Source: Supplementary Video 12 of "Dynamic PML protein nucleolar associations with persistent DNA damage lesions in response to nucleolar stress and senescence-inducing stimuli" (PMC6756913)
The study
The authors treat human non-cancerous cells with doxorubicin, a topoisomerase II inhibitor that damages DNA and inhibits ribosomal DNA transcription, at a dose that induces senescence. They use fixed-cell, super-resolution and time-lapse imaging to study how PML, the structural component of PML nuclear bodies, associates with nucleoli during treatment and after drug removal.

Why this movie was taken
It is part of the live imaging after drug washout. RPE-1 hTERT cells (immortalized human retinal pigment epithelium) stably expressing EGFP-PML IV (green) and RFP-B23 (nucleophosmin, a nucleolar marker; red) were kept in 0.75 µM doxorubicin for 48 h, then filmed after its removal on a wide-field live-cell system with a 40× objective. Capture sessions covered about 2–15 h and 24–34 h after removal; which part this clip covers is not printed. The frames are a small crop with two panels, apparently the green/red merge on the left and red alone on the right. No clock or scale bar is visible; the frame interval is not known.

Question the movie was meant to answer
How do the PML signal and the B23-marked nucleolar material change in shape and position relative to each other after the drug is removed?

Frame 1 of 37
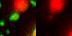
This clip probes how two nuclear condensates negotiate contact as a cell leaves genotoxic stress. The nucleolus forms around ribosomal DNA, where RNA polymerase I transcribes rRNA, and B23 marks its outer granular component, where ribosomal subunits mature. PML normally builds separate nuclear bodies, SUMO-rich shells that recruit partner proteins, and largely stays out of nucleoli. Doxorubicin traps topoisomerase II on DNA and blocks rDNA transcription. In other work on this cell line and drug, PML forms bowls on nucleolar caps that can protrude as funnels; when polymerase I resumes, funnels become separate PML compartments holding nucleolar material and damaged rDNA [PMC11466457].

Here, a B23-rich nucleolus lies beside a PML structure larger than the other PML foci nearby. PML appears concentrated in a shell around a dimmer centre, with only a trace of B23 there, far weaker than in the nucleolus. This may be such a nucleolus-derived compartment, though wide-field blur from the neighbouring nucleolus could contribute to the B23. Its origin, budded or assembled in place, cannot be judged yet. The nucleolus itself carries a faint PML haze, about a fifth as strong as the compartment, possibly a thin coat. Smaller PML foci, probably ordinary bodies, lie apart, while PML overlaps the edge of a second B23-positive region, possibly another nucleolar contact.

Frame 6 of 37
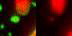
PML signal is building up on the main nucleolus. A faint haze in the first frame becomes, by frame 6, a continuous arc wrapping the end and one flank, while B23 still fills the interior. Over these frames PML at the nucleolar end rises by roughly 70%, more than the neighbouring PML compartment does (about 20%), so general sharpening of the image explains only part of it. PML is probably coating the nucleolar surface, perhaps binding proteins or rDNA exposed there by the earlier transcription block, so drug removal has not yet ended this contact. Nuclear rotation could also bring an existing coat into view.

The neighbouring PML compartment loses its tapered end, becoming more compact and rounded, but stays separate. Its weak B23 signal moves with it and by frames 4–6 forms its own peak, separated from the nucleolus by a darker gap, which favours trapped nucleolar protein over blur. The small PML foci move in roughly the same direction too, so most of this displacement is probably whole-nucleus drift, not travel of the compartment toward or away from the nucleolus.

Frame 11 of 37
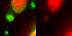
PML now encloses more of the nucleolar surface: the arc seen at frame 6 covers both visible flanks and the end from about frame 8, and it is still there at frame 11. PML at the nucleolar end rises by about another third while the PML compartment does not brighten, so a focus change alone is unlikely. This fits continuing PML recruitment to the surface, perhaps to proteins or rDNA left there by the transcription block, although a coat turning edge-on would also look stronger. At the tip B23 is dimmer where it overlaps PML, and the tip looks narrower, although tilt could do this.

The PML compartment contracts slightly but keeps nearly the same spacing from the nucleolus, with no fusion. Its weak B23 spot travels with it and stays distinct across a dark gap, clearest at frame 11, strengthening the case for enclosed nucleolar protein over blur.

My earlier whole-nucleus drift was too simple: the PML focus beside the nucleolus and the second B23 region shift much less, so the nucleus is probably rotating or deforming, or the pair is moving locally.

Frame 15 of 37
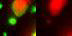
The PML coat and the PML compartment both persist as separate structures, so nucleolar contact is stable over this interval, with no sign of fusion or shedding. PML still follows both flanks of the nucleolus and its tip, where the signal turns more PML-rich from about frame 13 as B23 thins, and the coat continues to strengthen relative to the compartment, though more slowly than before. That may mark PML held on a B23-poor nucleolar margin, though a small tilt could do the same.

The compartment keeps roughly the same spacing from the tip as both move, apart from a brief closer approach at frame 13. Its shell is hard to resolve at frames 12–13 and clearer again at frames 14–15, probably through focus, not reassembly. Its B23 spot drops back from a peak at frame 11 to the level it had over frames 4–10 and stays centred on the compartment, so its nucleolar protein content appears steady.

The PML focus beside the nucleolus now moves in much the same direction, so shared nuclear motion explains more of the displacement than I last allowed, although the small focus below the compartment diverges slightly.

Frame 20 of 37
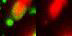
The PML-coated end of the nucleolus and the neighbouring PML compartment briefly draw together and partly separate again, without joining. Their blurred edges almost meet at frames 17–18, but by frames 19–20 the dark gap has widened and their spacing is only slightly smaller than at frame 15. By frame 20 the compartment lies more beside the tip than beyond it. Nucleolar deformation or rotation of the pair could explain this swing, and there is no visible fusion or transfer of B23.

The coat now shows an upper limit: a B23-rich part of the nucleolus with much less PML comes into view behind it from about frames 16–20. PML therefore marks one end, not the whole surface. Within that end B23 occupies a narrower, slanted core, while the PML-rich margin broadens along the outer flank and tip. This probably marks a B23-poor nucleolar domain that persists after drug removal, perhaps as granular material redistributes, although tilt could also widen the apparent margin.

The compartment becomes rounder and its hollow centre harder to see, which at this resolution need not mean that it has filled with PML. Its faint B23 spot still moves with it, further supporting retained nucleolar protein.

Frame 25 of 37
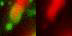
The PML-coated nucleolar end and its neighbouring PML compartment travel together over this interval, so the approach seen around frames 17–18 has not led to fusion. Both advance by similar amounts; the PML body on the other side of the nucleolus hardly moves and another focus takes a different path, consistent with nuclear rotation or local deformation added to shared drift. Faint PML signal spans the narrow gap at frames 24–25, but blur could produce it, so a physical bridge is not established.

PML still outlines both flanks and the tip at frame 24, while B23 thins toward the end and forms a slanted core. This supports a persistent PML-rich, B23-poor nucleolar margin, perhaps where granular material has withdrawn, though tilt remains possible.

Both markers fade at frame 22, recover by frame 24 and soften again at frame 25, which indicates focus changes rather than disassembly. The compartment's B23 spot fades and returns with them to its earlier level, so the compartment shows no lasting loss of nucleolar protein.

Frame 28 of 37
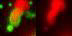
PML keeps hold of one end of the nucleolus and leaves the B23-rich body uncovered, so the nucleolus is sharply polarized. By frames 27–28 PML outlines this end as an oval pocket with two clear flanks; over the bare body PML has dropped to near background, so the pocket's signal is not spill-over from B23. B23 runs into the pocket as a narrower, dimmer tongue, with a shoulder where the uncoated body begins. In the same cell line and drug, PML bowls and funnels wrap nucleolar caps carrying damaged rDNA [PMC11466457]; the pocket resembles these, though this movie reports neither rDNA nor damage. PML signal over the tongue is probably shell above and below it, which wide-field imaging cannot separate from mixing.

The pocket advances further than the PML compartment, and by frame 28 their edges nearly touch: the PML dip between them has almost filled in. B23 keeps only a slight dip there, so neither fusion nor transfer is shown.

The compartment is sharp again at frames 27–28, as are the other PML foci, with at most a slight central dimming, so whether it is hollow cannot be settled. Its faint B23 spot remains.

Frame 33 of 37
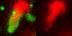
The PML compartment and the PML pocket on the nucleolus now join into one outline, so the separation I stressed through frame 28 no longer holds. The compartment moves back against the pocket at frame 29, and from then on no PML dip remains between them. It is not lost, however: it stays the most PML-rich end of the pocket in every frame, less distinct at frame 33 when the whole image softens. The result is an elongated PML sleeve with a cap-like tip. This fits two PML shells pressed together or partly joined, but stacking in depth would look the same in wide field. The B23 tongue narrows and tapers toward the compartment, and the dip between them disappears from frame 29. That could connect nucleolar contents, though transfer of B23 is not shown.

A small PML focus also reaches the nucleolus: it drifts nearer from frame 28, jumps most between frames 30 and 31, then stays at the shoulder where the pocket meets the uncoated, B23-rich body. It dims at frame 30 and is more than twice as strong at frame 31, so a different focus rising into view is possible; otherwise docking is likely, perhaps through affinity for the existing coat. PML contact is thus being remodelled and, here, extended rather than dissolved.

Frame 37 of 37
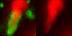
The PML sleeve still holds the nucleolar end when the clip closes, so the attachment outlasts the filmed interval. The compartment keeps its identity: it remains the most PML-rich part of the sleeve at its far tip in every frame and stands out as a compact sphere in contact with it at frame 36. Two apposed or partly joined PML shells therefore fit better than complete coalescence. The sleeve grows slightly longer and thinner than at frame 29, by about a tenth each way, so the coated end is being drawn out or is turning edge-on.

B23 forms a smoother taper from the uncoated body through the sleeve, reaching faintly toward the compartment by frame 37, and weakens within the sleeve while the bare body stays B23-rich. Nucleolar material may be continuous there, but overlap in depth remains possible and no B23 transfer is shown.

The docked PML focus stays distinct through frame 35, stretches along the flank at frame 36 and is only a weak peak in the coat at frame 37. It may be merging, although the last frame is softer. The larger PML body nearby looks ring-like and stays apart, so not every neighbouring PML body joins the coat over this period.

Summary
The nucleolus makes ribosomes around rDNA, and B23 marks its granular component. PML normally forms separate nuclear bodies, but after doxorubicin blocks rDNA transcription it can bind the nucleolar surface. The clip has no clock, so times are frame numbers.

At frame 1 a B23-rich nucleolus with only a faint PML haze lies beside a compact PML compartment holding a faint B23 spot. PML on the nucleolar end then rises about threefold by frame 20, while the compartment changes little: an arc by frame 6, both flanks and the tip by frames 8–11. From frames 16–20 an almost PML-free, B23-rich body shows behind the coat, and by frames 27–28 PML forms a pocket around a dimmer B23 tongue. The pocket and compartment approach briefly at frames 17–18, part, nearly touch at frame 28 and share one outline from frame 29, with the compartment remaining the PML-richest tip. A PML focus reaches the pocket's shoulder at frames 30–31. At frame 37 an elongated PML sleeve still holds a tapering B23 extension.

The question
The movie answers this partly. After drug removal, PML does not leave this nucleolus: its signal goes from a haze (frame 1) to a rim (frames 6–11), a one-sided pocket (frames 20–28) and an elongated sleeve touching or overlapping the compartment (frames 29–37). B23 goes from a broad, blunt end to a narrow taper, dimmest toward the PML-rich tip. The compartment starts apart and ends at that tip. Fusion, B23 transfer and the compartment's origin remain unresolved, because wide-field blur, focus changes and rotation can mimic contact, brightening or shape change. One cropped nucleolus expressing extra PML IV, with no untreated comparison, cannot show how typical this is or whether drug removal causes it.

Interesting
First, the compartment's faint B23 spot moves with it and stays at a similar level through most of the clip (frames 1–28). In this system PML funnels are reported to become separate compartments holding nucleolar material and damaged rDNA when polymerase I resumes [PMC11466457], so it may be one of these. In the study's Supplementary Video 10, a PML shell with a much stronger B23 core stays beside a nucleolus with no clear PML coat; here the compartment instead ends against a coated one. I am moderately confident of enclosure but not of origin. Confocal or super-resolution stacks, staining for rDNA and other nucleolar proteins, and B23 photobleaching would test its contents and exchange.

Second, PML covers only one end of the nucleolus, where B23 thins; the rest has almost no PML (frames 28–37). Reported PML–nucleolar associations coincide with damaged rDNA [PMC11466457], so this end may hold an inactive or damaged rDNA domain. The polarity is clear, but the cause is a guess here. rDNA FISH, polymerase I and DNA-damage staining, and nascent-RNA labelling could compare the two ends.

Third, one small PML focus appears to dock at the pocket and may be merging by frame 37, while a larger body nearby stays apart. This could reflect selective affinity, since PML's recognition of nucleolar caps depends on its SUMO-interacting motif and exon 8b region [PMC11466457], or chance. Confidence is low. Tracking many foci in three dimensions, with mutants of those regions, would help.

